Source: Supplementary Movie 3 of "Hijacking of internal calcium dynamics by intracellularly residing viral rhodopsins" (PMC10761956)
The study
The authors examine OLPVR1, a light-sensitive membrane protein (type 1 viral channelrhodopsin) encoded by a giant virus that infects algae. They express it in Xenopus oocytes, a mammalian cell line and living Xenopus laevis tadpoles, and test where it sits in cells and what light does through it.

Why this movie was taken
It is one of a set testing single tadpoles under light; others in the set use red light, a paralysing and anaesthetic treatment, or control lacZ RNA. Here one cell of a two-cell embryo was injected with 1 ng OLPVR1 mRNA, and the animal was filmed 4 days later, with no paralysing drug listed. It is a single greyscale view through a microscope of one tadpole in a 35 mm dish; there is no fluorescent marker. Green light (510-530 nm) was applied 4 times, about 2 s each. The first and last frames show no clock, scale bar or light label; the frame interval is not given.

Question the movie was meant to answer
Does the tadpole's behaviour change when green light goes on or off, and if so how, when, and is it the same each time?

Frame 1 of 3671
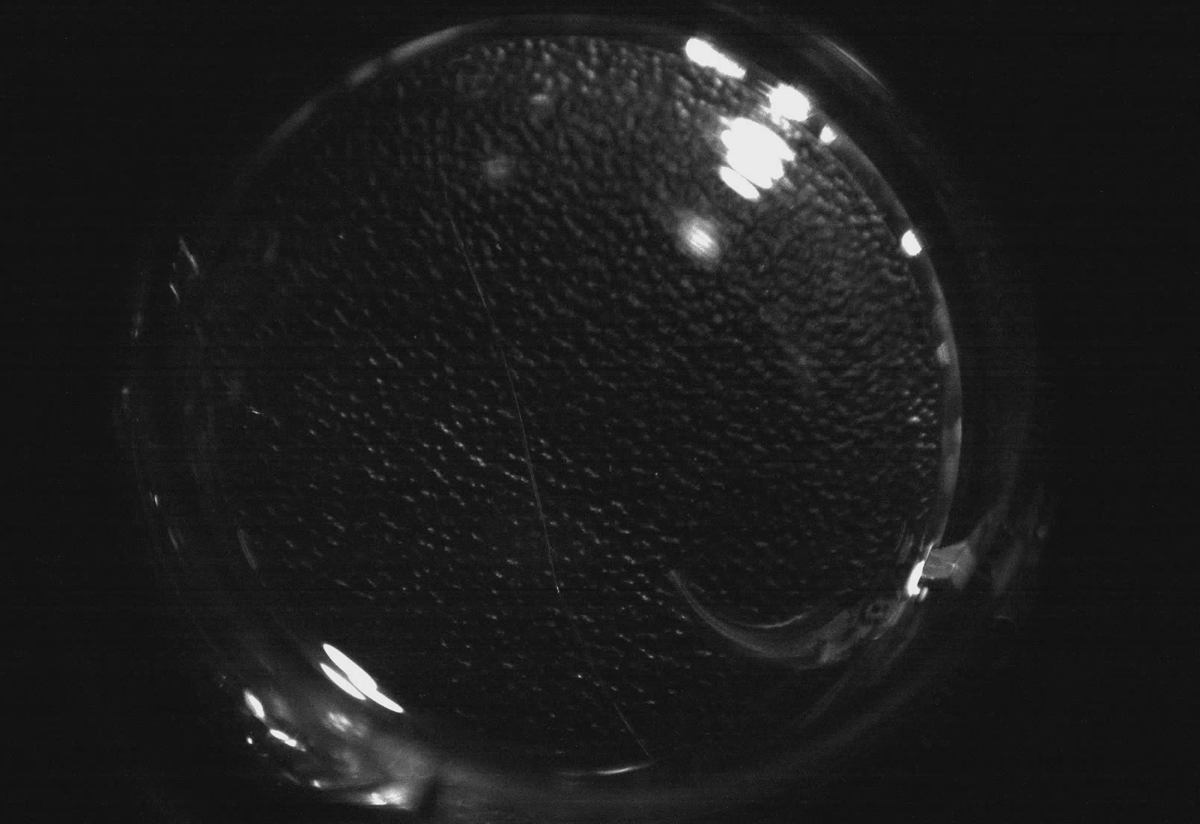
The system is a 4-day-old Xenopus tadpole, a swimming larva whose trunk and tail carry segmented muscle blocks on both sides. In normal Xenopus larvae, hindbrain and spinal circuits fire motor neurons on left and right alternately. Their acetylcholine excites the muscle, the sarcoplasmic reticulum releases calcium, and the fibres shorten, so bends travel tailward. Between bouts the animal can rest for long periods.

Here OLPVR1 mRNA went into one cell at the two-cell stage. The first cleavage usually separates left from right, so the protein is probably enriched on one side, in muscle, neurons and skin alike. Other work describes OLPVR1 as a light-gated cation channel. Green light could therefore excite neurons, or raise calcium in muscle directly; this movie alone, with no paralysing drug, may not separate these. The tadpole's own eyes and pineal also sense light, hence the lacZ controls.

At the start the tadpole lies against the dish wall, its translucent body faintly outlined by scattered light, with the head end at the wall and the tapering tail curved back into the dish in a smooth C. That posture could be rest along the curved wall or a one-sided contraction; one frame cannot tell. No light pulse is evident, so I take this provisionally as the baseline.

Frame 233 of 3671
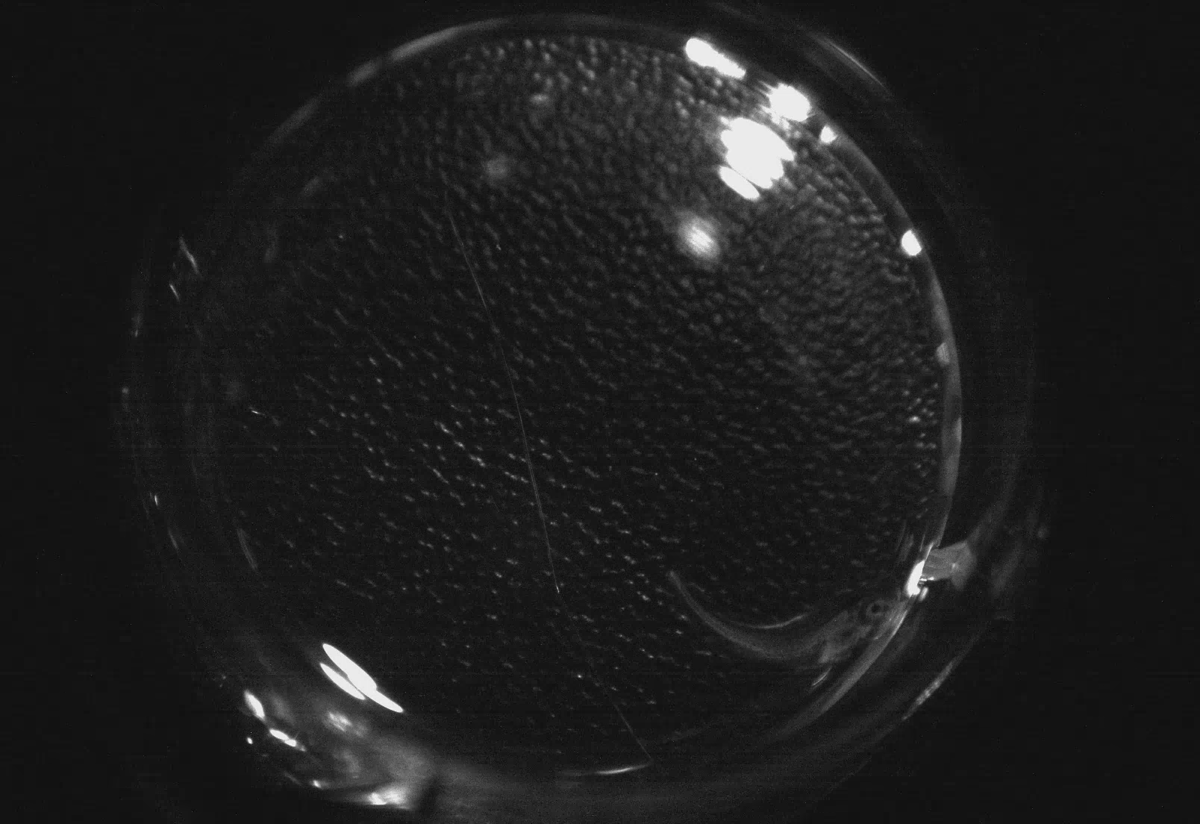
The tadpole stays at rest through this interval, with the edge of the first green beam only just reaching the dish. Its head, eye and tail tip hold their places from frame 1 to the end of the interval, the tip wandering by less than a hundredth of the body length. The swimming circuits are therefore silent and the C-shaped body is a held posture. That favours resting against the wall over a light-driven contraction, though a steady one-sided muscle tone or a fixed bend in the trunk remains possible.

By frame 233 the dish wall near the head has begun to brighten while the animal is hardly better lit, so I read this as the beam's rim rather than full exposure. If so, OLPVR1 has received little light so far. Channelrhodopsins generally open within milliseconds of full light, but visible bending needs more: neurons or muscle must be excited, calcium must rise and the fibres must shorten. The unchanged body therefore says nothing yet about whether light can drive contraction.

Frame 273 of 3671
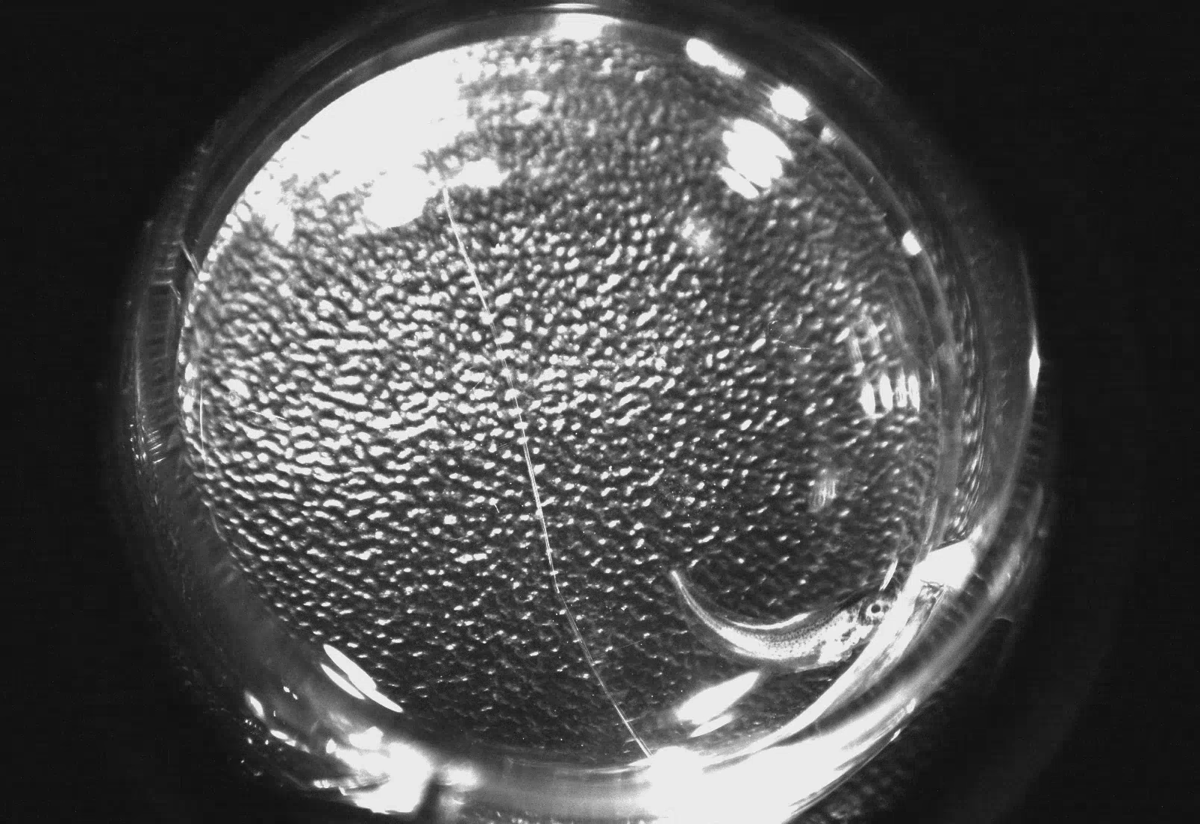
The tadpole stays still as strong light floods the dish, so the light has not yet recruited its swimming muscles. Full exposure begins between frames 240 and 246, peaks around 260-267 and has eased by 273. This is presumably the first green pulse, although greyscale cannot confirm the wavelength. The eye, trunk and tail tip keep their places throughout, and the C-shaped bend neither tightens nor relaxes.

Motor neurons and muscle normally respond within tens of milliseconds once they reach threshold. If OLPVR1 is gating current here, it has therefore probably not depolarised enough of them, or calcium in the fibres is still below the level for contraction. A slower route through intracellular calcium stores could add delay; other work reports that OLPVR1 can release calcium from the endoplasmic reticulum without changing the surface membrane potential [PMC13582892]. Low expression is also possible. The tadpole's own photoreceptors have not triggered an escape either. A delayed or light-off response remains open.

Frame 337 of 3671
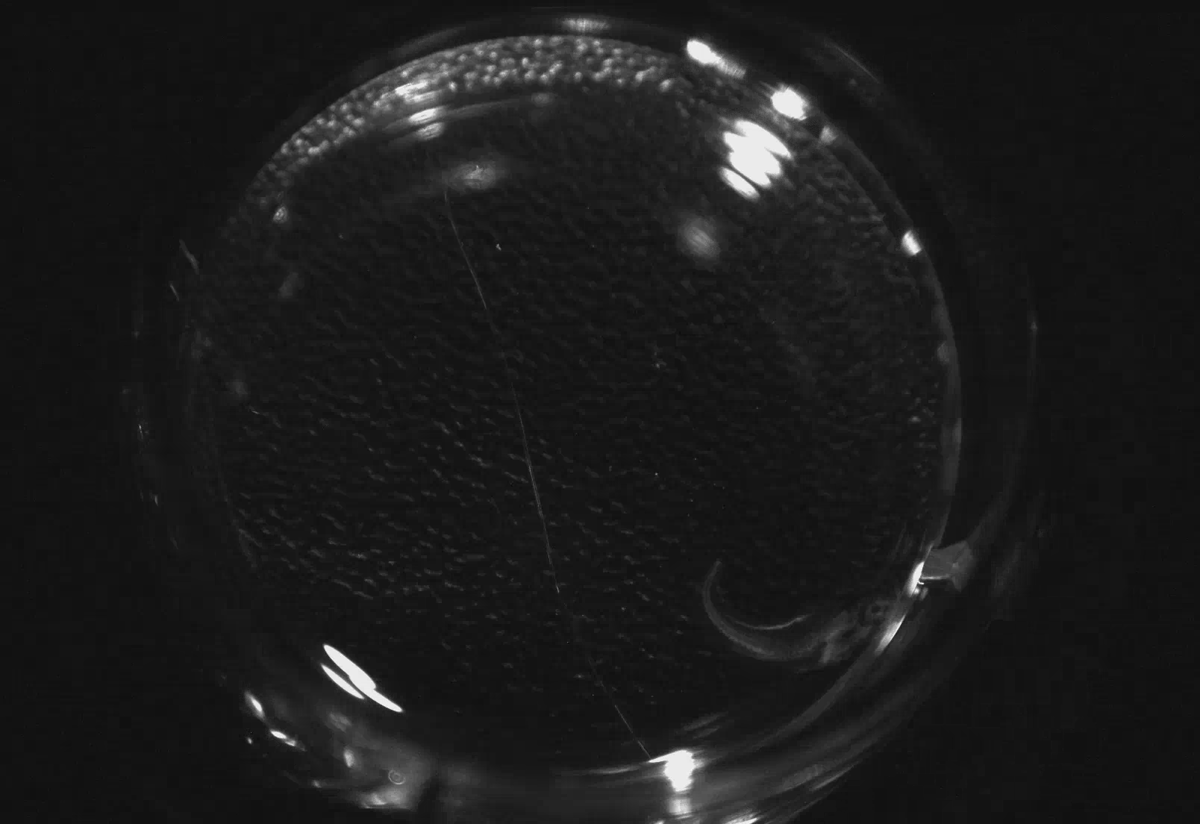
The tadpole now responds, tightening its C into a hook while the light is on. The tail tip first shifts between about frames 274 and 281, covers more than half of its in-light travel by 288, then creeps on toward the concave side. The head stays against the wall. The tail is still curling slightly further at 337, when the main light has just gone and only the beam's edge remains. The tip has then moved about a sixth of the body length. This supports the delayed response left open earlier. If the pulse lasted the stated 2 s or so, the bend begins very roughly 0.7-1 s after onset.

The one-way flexion without left-right alternation looks like sustained shortening of muscle on the concave side, not a swimming bout. One-sided OLPVR1 could produce this, though the injected side is unknown. The brisk start followed by a creep suggests that a threshold is crossed and tension then builds, perhaps as calcium leaves internal stores in the muscle fibres. Gradual motor-neuron recruitment could look similar. The loss of the main light has not relaxed the tail, as expected if calcium takes time to clear.

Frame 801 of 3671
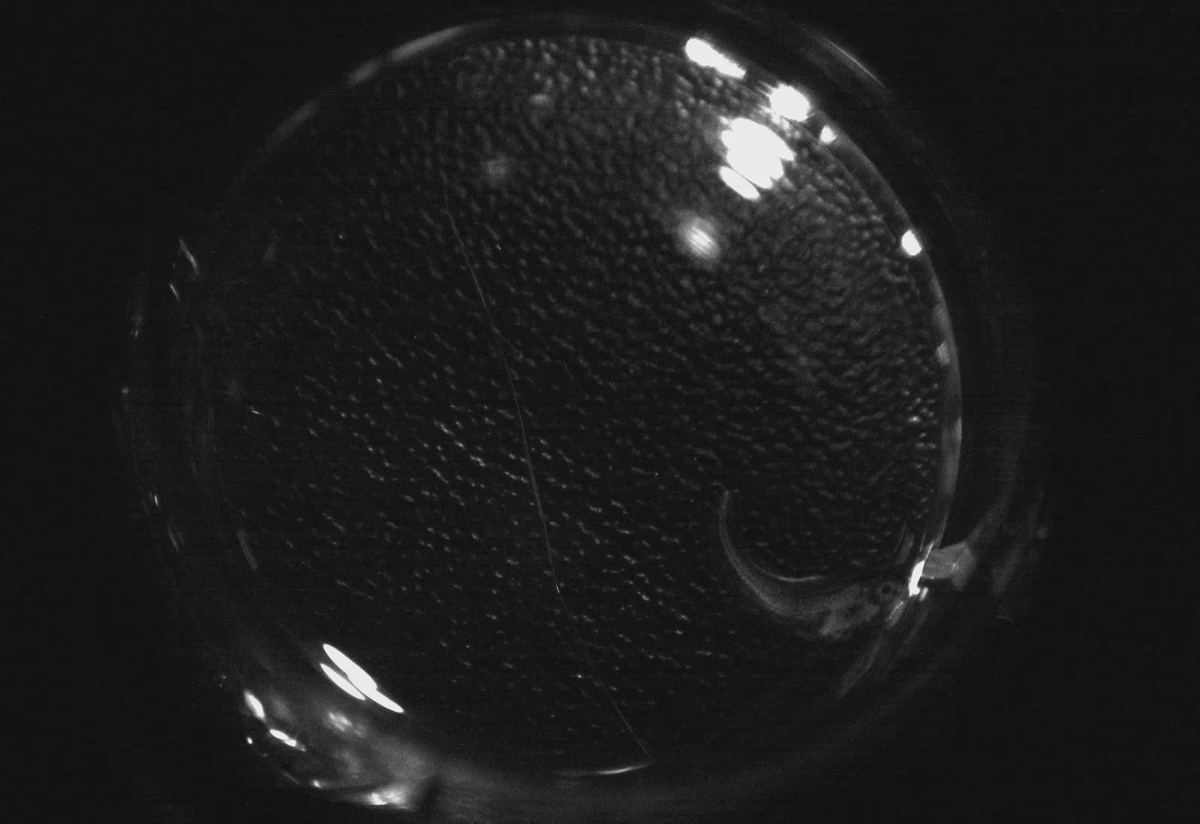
The tadpole does not simply hold its curl in the dark: it twitches hard, then stays restless for hundreds of frames before settling. With the main light gone and the beam's edge fading by about 351, its tail keeps tightening until 372. At 379 the whole body is caught in a sharp bend toward the same side, with the head pulled out of place. By 386 the tail has sprung open again. The head comes to rest about a tenth of a body length from where it lay. Until about frame 720 the tail tip flicks inward and outward repeatedly, as at 596, 610, 631 and 645, and it opens to a nearly straight line around 530. Meanwhile the body pivots about the head, and from about 730 it lies quiet.

Such quick, reversing movements point to bursts of motor-neuron drive more than to slow calcium clearance in muscle, which better fits the smooth tightening before 379. In hatchling Xenopus, dimming excites the pineal eye and starts swimming after 70-110 ms [PMC9810627]. The jolt comes about 42 frames after the main light goes, probably too late for that reflex alone. Neurons still excited after OLPVR1 activation are an alternative. The trunk never bends to the opposite side and the animal stays by the wall, but full swimming beats could be too fast for the frames examined.

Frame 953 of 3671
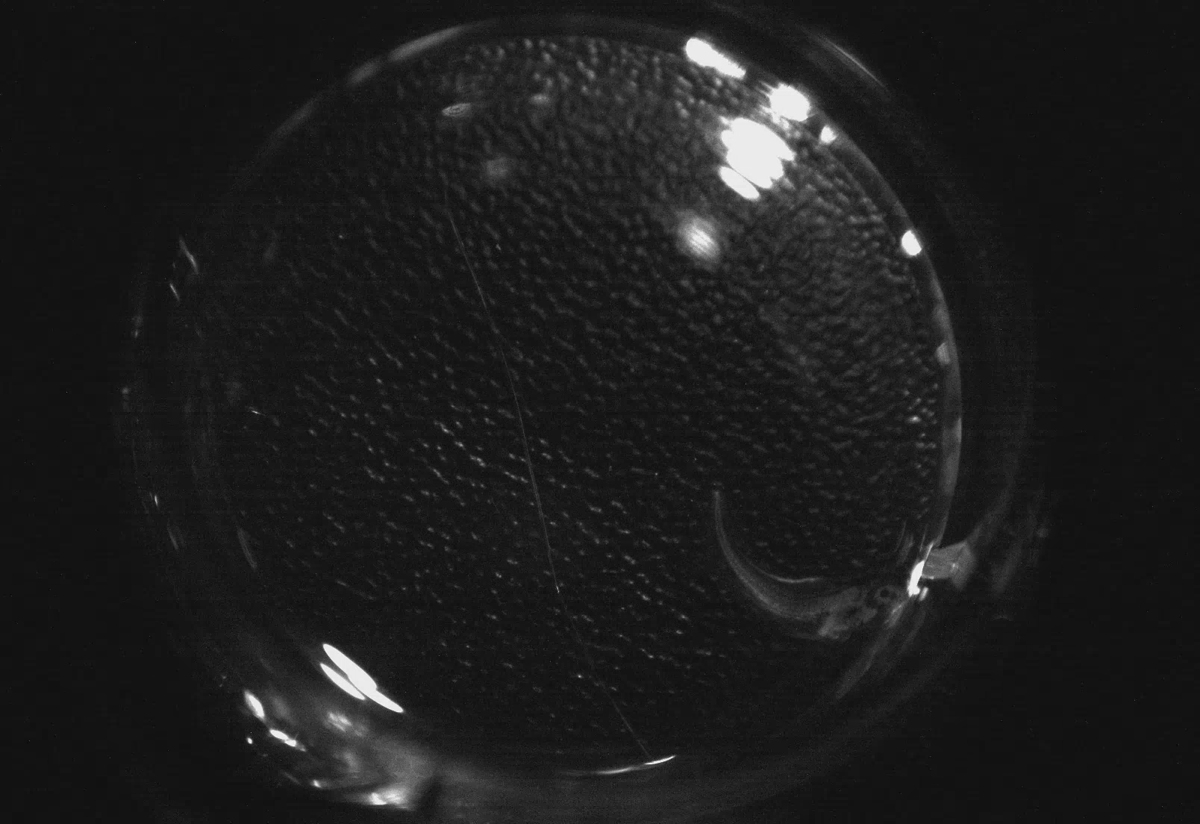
The tadpole now rests in its curl, the twitching over, and the bend loosens only a little. The tail tip creeps outward while the eye and head stay almost fixed by the wall. No beat or flick appears, so the swimming circuits have fallen silent. This opening is far slower than ordinary relaxation of twitch muscle. It probably reflects residual tone fading, or elastic recoil and drift of a body whose fibres have largely relaxed; outline alone cannot show calcium.

New glints at the far side of the dish by frame 953, absent at 928, probably mark the edge of the second light beam arriving. The tadpole has not visibly reacted, which fits the delay after the first exposure. It enters this test already bent, so renewed one-sided contraction should tighten the curl again after a similar delay. A matching response would favour a light-driven effect over a chance flexion, though the animal's own photoreceptors would still need excluding.

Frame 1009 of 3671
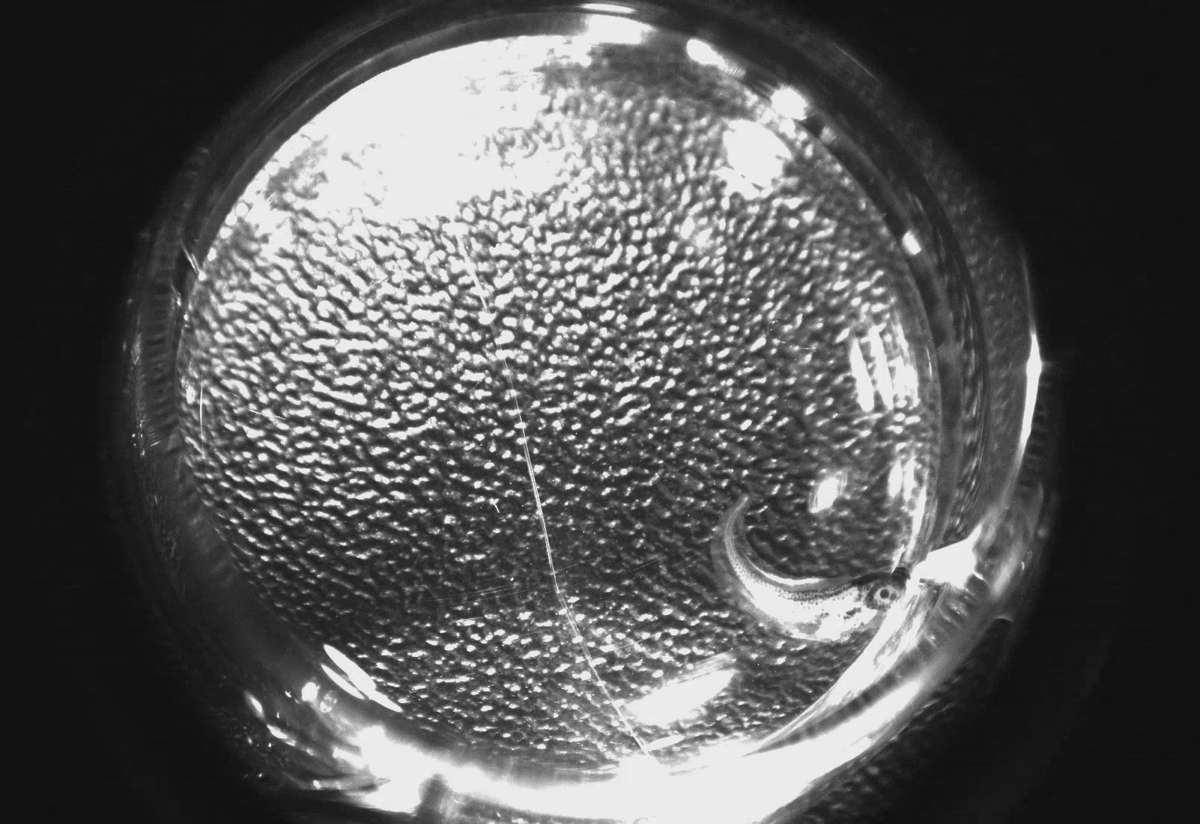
The tadpole answers the second light exposure as it did the first, by slowly curling further toward the side that is already concave. Full light arrives between frames 962 and 972. The tail holds its shape through about 981, then its tip moves inward from about 990 and is clearly hooked by 1009, with the light still on and the eye and head fixed at the wall. The same direction and a similar delayed, smooth course make a chance flexion less likely.

The delay is roughly 10-30 frames, apparently shorter than the 40 or so before. Residual calcium or tone in the muscle could bring it nearer threshold, but two trials cannot establish a trend.

Mauthner-driven escapes in other work bend the body within tens of milliseconds, so this gradual curl does not look like a startle. It fits sustained one-sided shortening, probably through OLPVR1-driven calcium rise or motor-neuron drive. The outline cannot separate these, and slower responses from native photoreceptors remain possible.

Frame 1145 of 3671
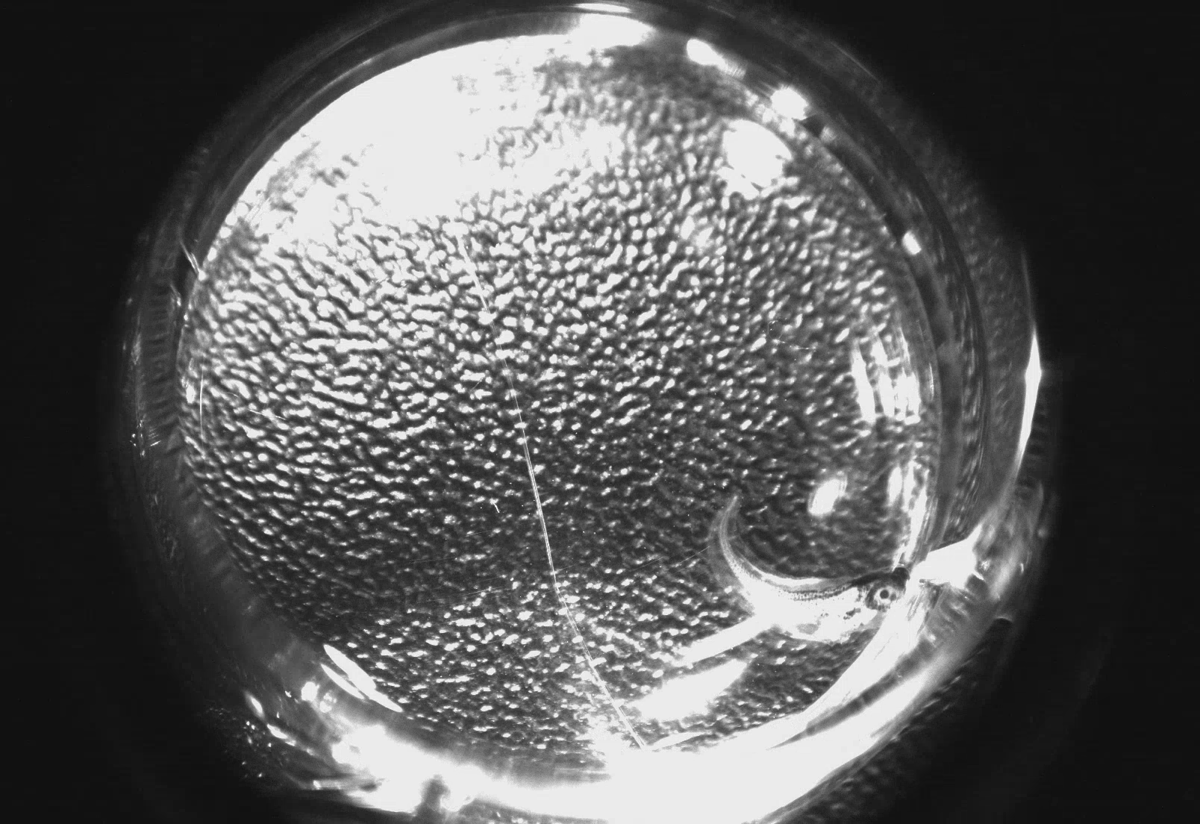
The tadpole has stopped tightening its curl and now holds it, with a slight loosening, although the light is still on. From frame 1009 to 1145 the tail tip creeps outward by a small, steady amount and its hook softens, while the eye and head stay fixed at the wall. No beat or alternating bend appears, so the response remains a single held flexion.

Light therefore seems to trigger a curl that quickly reaches a ceiling, rather than shortening that grows with exposure. Partial channel inactivation is common in other channelrhodopsins under steady light, and calcium re-uptake, fading motor drive or elastic resistance could also limit the bend; outline alone cannot choose between them. Shifting glare beside the belly suggests the beam moved, so a change in dose is another possibility.

This exposure has already lasted at least 173 frames, probably longer than the first, so my earlier conversions to seconds are unreliable.

